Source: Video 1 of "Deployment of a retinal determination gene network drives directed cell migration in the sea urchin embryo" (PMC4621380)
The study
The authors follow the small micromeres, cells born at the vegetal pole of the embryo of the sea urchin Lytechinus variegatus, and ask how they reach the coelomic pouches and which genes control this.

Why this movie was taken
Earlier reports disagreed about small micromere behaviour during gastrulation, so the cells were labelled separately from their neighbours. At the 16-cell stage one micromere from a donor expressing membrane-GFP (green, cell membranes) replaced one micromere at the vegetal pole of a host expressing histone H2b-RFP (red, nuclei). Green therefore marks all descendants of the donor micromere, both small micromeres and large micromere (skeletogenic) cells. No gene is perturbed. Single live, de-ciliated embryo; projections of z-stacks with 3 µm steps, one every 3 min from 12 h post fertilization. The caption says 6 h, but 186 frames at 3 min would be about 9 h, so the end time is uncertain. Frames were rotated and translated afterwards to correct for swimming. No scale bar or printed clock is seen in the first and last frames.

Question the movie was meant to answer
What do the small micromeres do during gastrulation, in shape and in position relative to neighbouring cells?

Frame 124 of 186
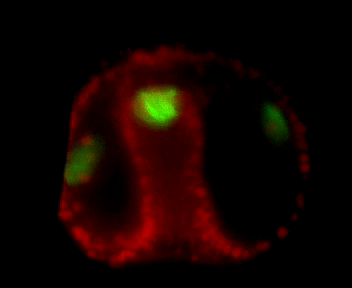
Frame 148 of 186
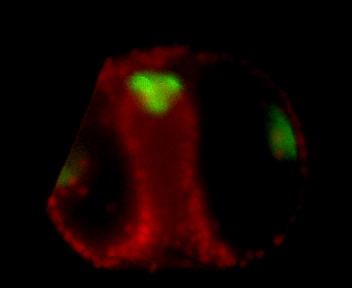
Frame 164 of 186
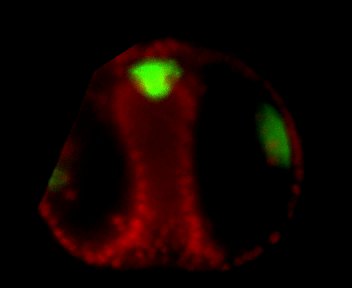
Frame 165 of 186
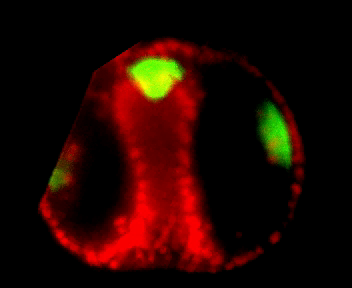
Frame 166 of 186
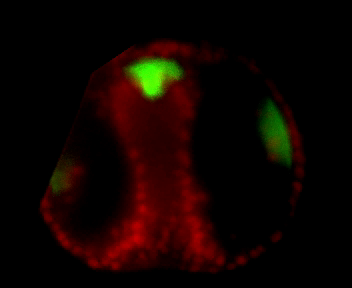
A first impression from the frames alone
The donor group spreads two broad side arms near the animal ectoderm, then loses them without separating. Frames: the compact group (127) gains opposite animal-facing arms by 138-143. It keeps an asymmetric T or wedge shape through 148-170 and becomes more compact by 175-180, before cropping dominates at 186. The arms overlie the host walls on both sides and last much longer than earlier excursions. Inference: the group may be testing both sides or shifting to a more motile state before left-right sorting, perhaps in response to a nearby ectodermal cue. Shape change is supported, but ectodermal contact and causation are not shown. Turning of a flattened group could mimic part of it.

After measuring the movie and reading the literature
Future germ cells fan out beneath the roof
In one sea urchin embryo, as the growing gut nears the roof, a labelled clump of small micromeres (likely future germ cells) becomes a T or wedge that fans out on its roof-facing side for about 37 frames, which most simply looks like the first step of leaving the gut wall that the paper shows in a fixed embryo.

What cannot be tested comes first: this is one embryo, one labelled group and one projected movie, with no depth, host membranes, laminin or cell departure. Cause and mechanism are therefore inference.

In a sea urchin embryo the small micromeres ride at the tip of the growing gut and later leave it for the coelomic pouches. The first reader saw the labelled group put out two side arms near the animal roof, then lose them, and wondered whether it was sampling left and right.

The spreading is real. The group is round in frames 119-132, then within about eight frames its roof-facing side becomes roughly twice as wide as its gut-facing side (ratio 1.05 to 1.94). The ratio exceeds 1.4 in 37 of 37 frames 140-176 and 0 of 131 frames 1-131 at four thresholds, and in 34 of 37 at the strictest. If the group may be tilted to its most wedge-like view, brief earlier wedges reach 1.56, so strength and persistence are what is new, not wedge shape itself.

The loss is weak. Only the right arm shortens, to 17 px, while the left stays at 25 px, and only about three frames are uncropped.

The best reading (0.55) is that these cells begin to leave the gut wall: a stalk remains in the epithelium while basal ends fan over host neighbours, with a bright line that could be a cell border. The paper's Figure 2A, a fixed embryo, shows that stalk-and-flare shape at a laminin gap, and its text puts delamination after 20 h. Figure 1C already prints a flared frame from this movie, as '18h00m'. By eye it is near frame 159, about 20 h at the stated 3 min. Labels and interval disagree, so the stage is uncertain; by the label, the flare precedes the stated EMT.

Some measurements cut against active spreading. The gap to the roof steps at 132 and host landmarks at 135, before the flare at 140. Passive flattening (0.20) or a partial turn (0.17) could follow that order. The host step is under 10% against 40% for group width, which makes a turn an unlikely full cause, but 3D is needed. After onset, shape does not follow the gap (rho 0.05). Nothing shows contact, a cue or left-right testing.

The nearest opened paper is the source itself. What remains new is an unplotted time course in one embryo, and the closed 2014 migration paper may already have it.

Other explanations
1) Passive reshaping as the tip meets or flattens under the roof (0.20). For: best single step times are gap 132, then host gut width and skeletogenic cluster distance 135, then the flare 140, so host changes come first. Against: gut width just below the group changes little (about 84 -> 87 px); after onset shape and gap are unrelated (rho 0.05). Needs host membranes; not separable from active spreading.
2) A flattened or already wedge-shaped group turning toward the camera (0.17). For: bright-line direction changes between 121-124 and 151-154; cluster-to-gut distance steps from 105 to 113 px at 134-136, just before the flare; brief tilted wedges existed earlier. Against: the host step is under 10%, group width rises about 40%; sustained ratios near 2 were not reached earlier at any tilt tested within the image plane. Needs 3D; not excluded. A good rival for the late compaction too, although host distance is then stable (118 -> 116 px).
3) Ordinary pseudopodial activity, as earlier (0.06). Against: 0 of 131 earlier frames pass 1.4 untilted.
4) Left-right testing driven by an ectodermal cue (0.02). Untested: the embryo's left-right axis is unidentified, contact unresolved, no perturbation.

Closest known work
Nearest opened: PMC4621380 (source). Same movie, cells and flared shape, and fixed evidence of delamination. Left as new: only the time course (about 8-frame onset, about 37-frame plateau) in 1 embryo.
PMC12673967 (opened by passages): germ cells reach the archenteron top, then separate left and right; no shape data there.
PMC3467216 (opened by passages): Nodal controls asymmetric separation of small micromeres; no live shape data there.
PMC9521734 (opened by passages): live-imaging review; my search words matched only its reference list.
PMC4164171 (Campanale 2014): tried, not in the open collection; known only through the source's citation for blebs, protrusions and active migration. It could already contain this time course. PMC5792056 was also unavailable.
Yajima & Wessel 2012 and Hardin 1988: not opened, cited by the source.

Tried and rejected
Display scaling and blooming: rejected. Splice or flash: only frame 165. In-plane tilt from the authors' rotation correction: weakens the earlier contrast (peak 1.56) but does not produce the sustained flare. Out-of-plane rotation: not rejected; host landmarks step before the flare. Gap-graded response: rho -0.60 over 119-178 but 0.05 within 136-178, so no graded relation. Ectoderm contact: untestable, since red is nuclear and projected. Two-arm loss: not supported. The width measure was checked against visible cases: round frames read about 1, visible T frames about 2. Ten searches surfaced no paper plotting this shape over time, but key papers were closed.

